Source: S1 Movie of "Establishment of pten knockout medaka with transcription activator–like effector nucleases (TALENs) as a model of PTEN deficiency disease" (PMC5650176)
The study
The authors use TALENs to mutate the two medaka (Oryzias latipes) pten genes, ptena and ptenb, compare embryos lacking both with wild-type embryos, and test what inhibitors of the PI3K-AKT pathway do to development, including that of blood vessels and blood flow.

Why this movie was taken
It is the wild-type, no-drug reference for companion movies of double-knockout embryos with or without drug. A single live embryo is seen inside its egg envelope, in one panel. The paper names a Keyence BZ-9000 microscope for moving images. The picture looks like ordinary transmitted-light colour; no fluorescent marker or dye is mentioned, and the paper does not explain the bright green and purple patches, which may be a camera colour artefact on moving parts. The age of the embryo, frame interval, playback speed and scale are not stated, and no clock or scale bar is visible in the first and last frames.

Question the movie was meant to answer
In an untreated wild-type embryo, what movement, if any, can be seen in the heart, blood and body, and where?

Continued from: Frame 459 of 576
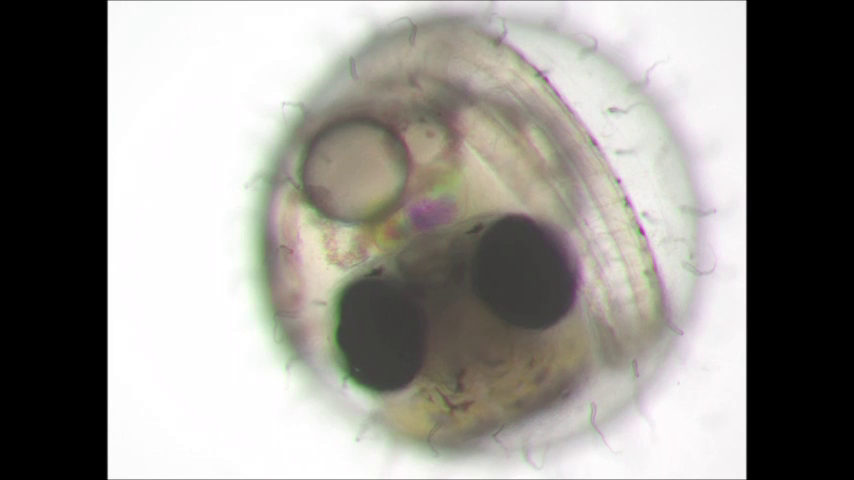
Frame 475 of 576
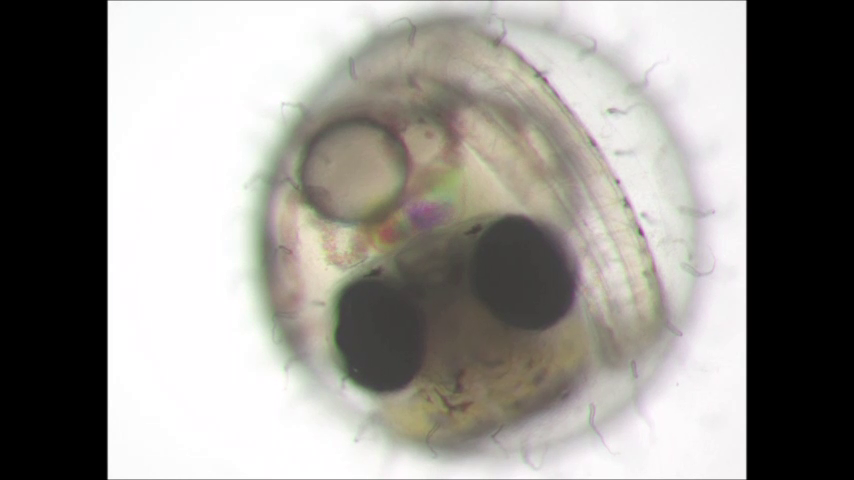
The heart is sampled a little further from, or earlier in, the same phase, with the presumed atrium holding more blood while the presumed ventricle looks smaller. Nothing changes to frame 462. By frame 475 the atrium's blood-tinted spot, dark to both green and blue light, is larger and stronger, so red cells probably occupied more of the chamber in both exposures. The ventricle's area dark to green light has narrowed and tapers at its trunk end, and the paler tissue beyond it has spread. This pairing supports an atrium refilling as ventricular muscle shortens, though a ventricle just starting to refill would look similar and inflow is not traced.

The edging on the eyes weakens as the egg settles after its small shift, so the heart's change is not explained by whole-egg movement. The somites keep their curve, showing no body twitch. Grains in the yolk track rearrange within its outline, again probably passing red cells.

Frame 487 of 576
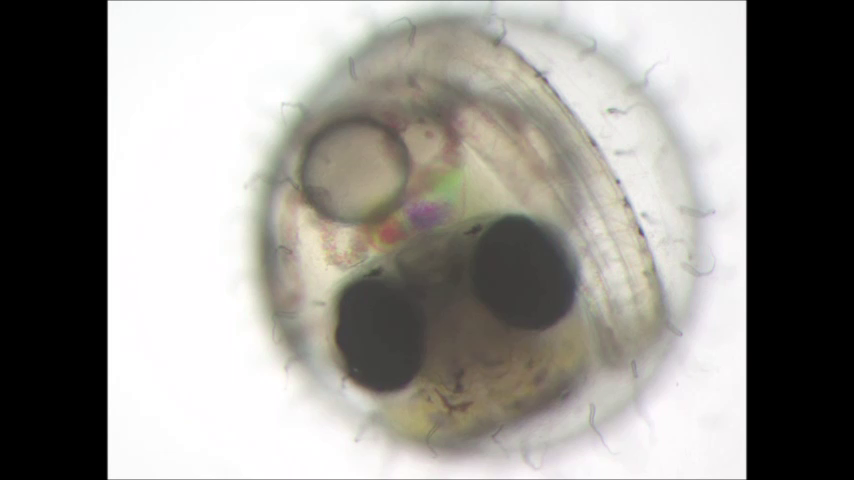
The heart's blood pools keep the outlines they had at frame 475, while the red-light exposure is caught at a different phase of the beat. Nothing of substance changes before frame 487. Then only the red-light exposure is replaced: in it the presumed atrium and the junction between the chambers become paler, while the presumed ventricle darkens out to its trunk end. The spot dark to green and blue light therefore looks brighter and more blood-tinted without having gained blood in those exposures. In red light the pattern is instead a fuller trunk-side chamber beside an emptier partner, so the exposures again disagree about which chamber is full. That fits alternate filling, but it gives no direction and no rate.

The tissue beyond the presumed ventricle, pale to green light, contrasts more strongly for the same reason and is bounded by a thin line, probably a chamber or pericardial wall.

The edging on eyes and chorion fades as the new exposure lines up better with the others, yet the heart's mismatch strengthens, confirming motion of its own. Grains in the yolk track change again, probably passing red cells. Somites and tail show no bending.

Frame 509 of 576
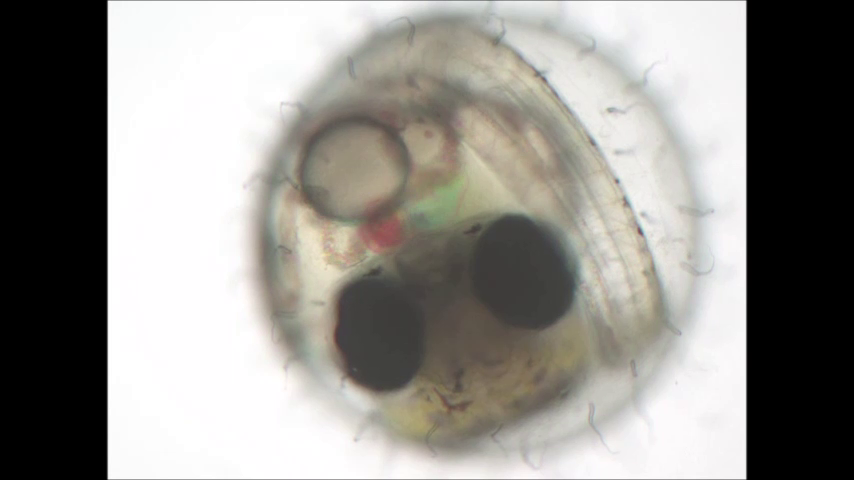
The heart is now caught at nearly the reverse of its state around frames 289 to 305, with the presumed atrium probably full and the presumed ventricle probably near empty. Nothing changes to frame 491. By frame 509 the atrium is broad, rounded and strongly blood-tinted, dark to both green and blue light, and it overlaps the oil droplet's rim. The ventricle's area dark to green light has gone, leaving a small dusky spot against the atrium inside a space pale to green light. That spot is probably the contracted ventricle or its last blood. Seeing both extremes strongly supports chambers that fill and empty alternately, although neither ejection nor inflow is traced and no rate follows.

The edging on eyes, droplet and chorion changes tint together, so the egg again shifted slightly, but far less than the heart changed. Somites keep their curve, showing no body twitch. Grains in the yolk track rearrange, probably passing red cells.

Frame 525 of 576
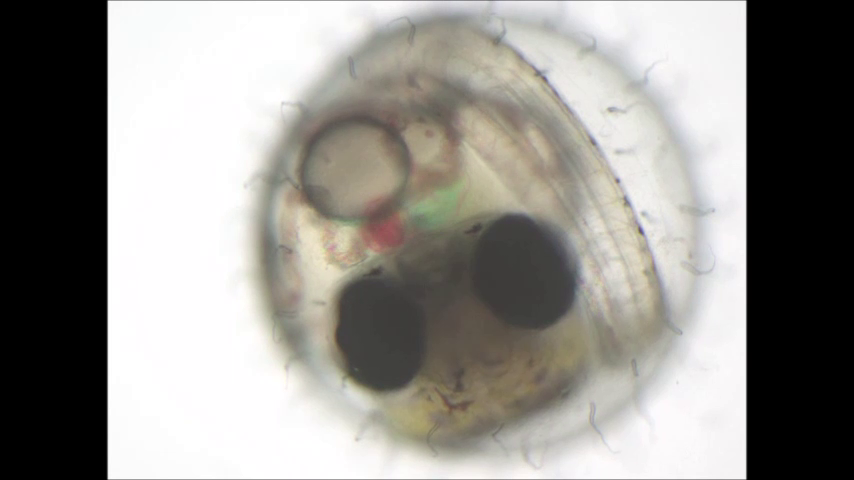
The heart is sampled at almost the same phase as before, with the presumed atrium still full of blood and the presumed ventricle near empty, so this adds consistency rather than a new contraction. By frame 525 the dusky spot in the ventricle's space has faded a little, as expected if it was leftover blood or moving wall rather than fixed pigment. A small pool of blood has meanwhile appeared at that space's trunk end, as it did near frame 147. The emptied chamber may be starting to refill from there, or, if sampling runs backward, finishing its emptying.

The trunk gives better evidence of circulation: grains beside the nearer eye change along lines parallel to the body axis, about three times as much as in the muscle alongside for the clearer track, while the somite boundaries keep their spacing. They are probably red cells in axial vessels, but artery and vein cannot be told apart, nor flow direction read. Grains in the yolk track rearrange too.

Edging on the nearer eye changes tint, suggesting a slight whole-egg shift; the trunk keeps its curve, so no body twitch is visible.

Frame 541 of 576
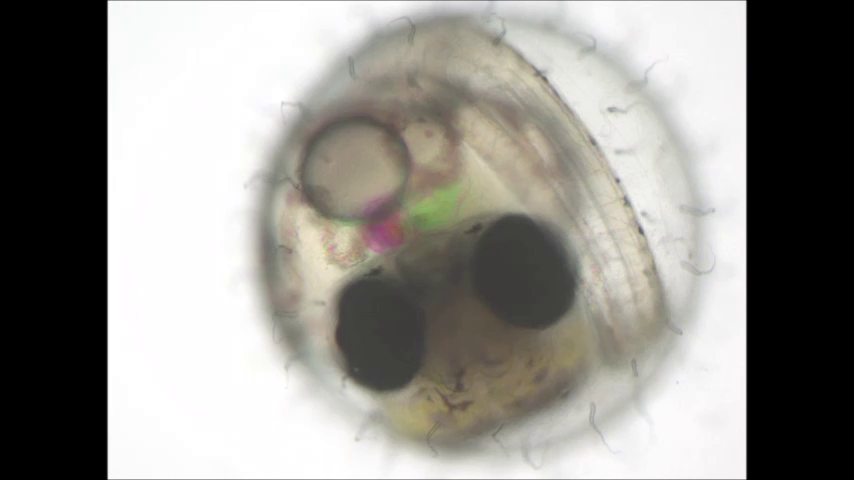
The presumed atrium and ventricle have exchanged states between one exposure and the next, so the heart is caught on both sides of a changeover. At frame 536 only the blue-light exposure changes. In this newer exposure the presumed atrium, full before, has lost most of its blood, keeping a remnant on its partner's side, and the presumed ventricle, empty before, is largely full out to its trunk end. The slightly older green-light exposure, from around frame 524, still shows a full atrium and an empty ventricle. Taken in that order, blood left the atrium and the ventricle filled, as an atrial contraction would do. The exposures may come from different beats, however, so the transfer itself is not traced, and the near-identical state at frame 541 gives no rate.

Grains in the yolk track change within a fixed outline in the new exposure, and those beside the nearer eye probably do too, again as expected of red cells. The eye's edging fades as this strong chamber mismatch persists, so whole-egg movement does not explain it. Somites keep their curve, with no visible twitch.

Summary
The medaka embryo lives on yolk inside its chorion, and its heart drives the circulation that distributes nutrients and oxygen. In medaka, yolk veins return blood to the atrium, which fills the ventricle, and the ventricle pumps it to gills and body.

Here two adjoining chambers between oil droplet and head, one on the yolk-vein side and one on the trunk side, exchange blood. The file replaces mainly one light exposure at a time, so each exposure can be read alone. In green light the trunk-side chamber is full and its partner empty near frame 7; the partner is full and the trunk-side chamber empty from 127 to 147; the first state returns from 289 to 350 and the second by 508. Blue light shows the same sequence at other frames, with the yolk-vein-side chamber full at 22–58, the trunk-side chamber full at 204–253, and the yolk-vein-side chamber full again at 366–406. States recur after roughly 350 to 400 frames. Unchanged stretches are probably repeated images rather than cardiac pauses, and true capture times are unknown.

Grains rearrange in the yolk track beside the heart and along the trunk's axial vessels, probably as red cells pass. The whole egg shifts slightly, notably at frames 350 and 459, while the trunk keeps its curve.

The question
Largely answered for place, not for speed. Heart movement is the clearest: both chambers fill and empty in opposition, under the head beside the oil droplet. In green light the yolk-vein-side chamber goes from no visible blood to its full area as the trunk-side chamber goes from full to almost none. The ordered series of states makes a repeating beat the best explanation, but the views come from different beats, so no rate or rhythm follows.

Blood movement is probable in the yolk track throughout and in two parallel tracks along the trunk beside the nearer eye; the clearer trunk track changes more than the muscle next to it. No cell can be followed, so direction and speed are unknown. No body twitch is seen; the largest egg shift, under 1% of the egg's width, moves eyes, trunk and chorion almost equally and fits a jolt better, though a brief twitch is possible.

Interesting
1. Green, blue and red exposures each drift through the same series of heart states, offset from one another by about a third of the series. A steady beat sampled close to a multiple of its period would do this. Other work reports about 163 beats per minute in medaka embryos at 28 °C [PMC7005164], but this file cannot test that. Confidence in a regular beat is moderate; fast single-exposure video with timestamps would measure it.

2. Which chamber is the atrium remains open. I took the yolk-vein-side chamber for the atrium, yet in file order the trunk-side chamber fills from its trunk end and keeps its last blood beside its partner, as an atrium with inflow at that end might. If sampling slips backward through the beat, the same views show a ventricle filling from its partner and emptying toward the trunk end. Confidence in the names is low; a cardiac chamber reporter or fast video of the flow would settle it.

3. The trunk shows no bending, even around egg shifts. The embryo may be quiet between spontaneous movements, anaesthetised, or restrained by the chorion, which naturally limits embryo movement [PMC7005164]. Confidence that no large twitch appears is moderate, but the cause is a guess; longer timed recordings and a touch test without anaesthetic would separate these.

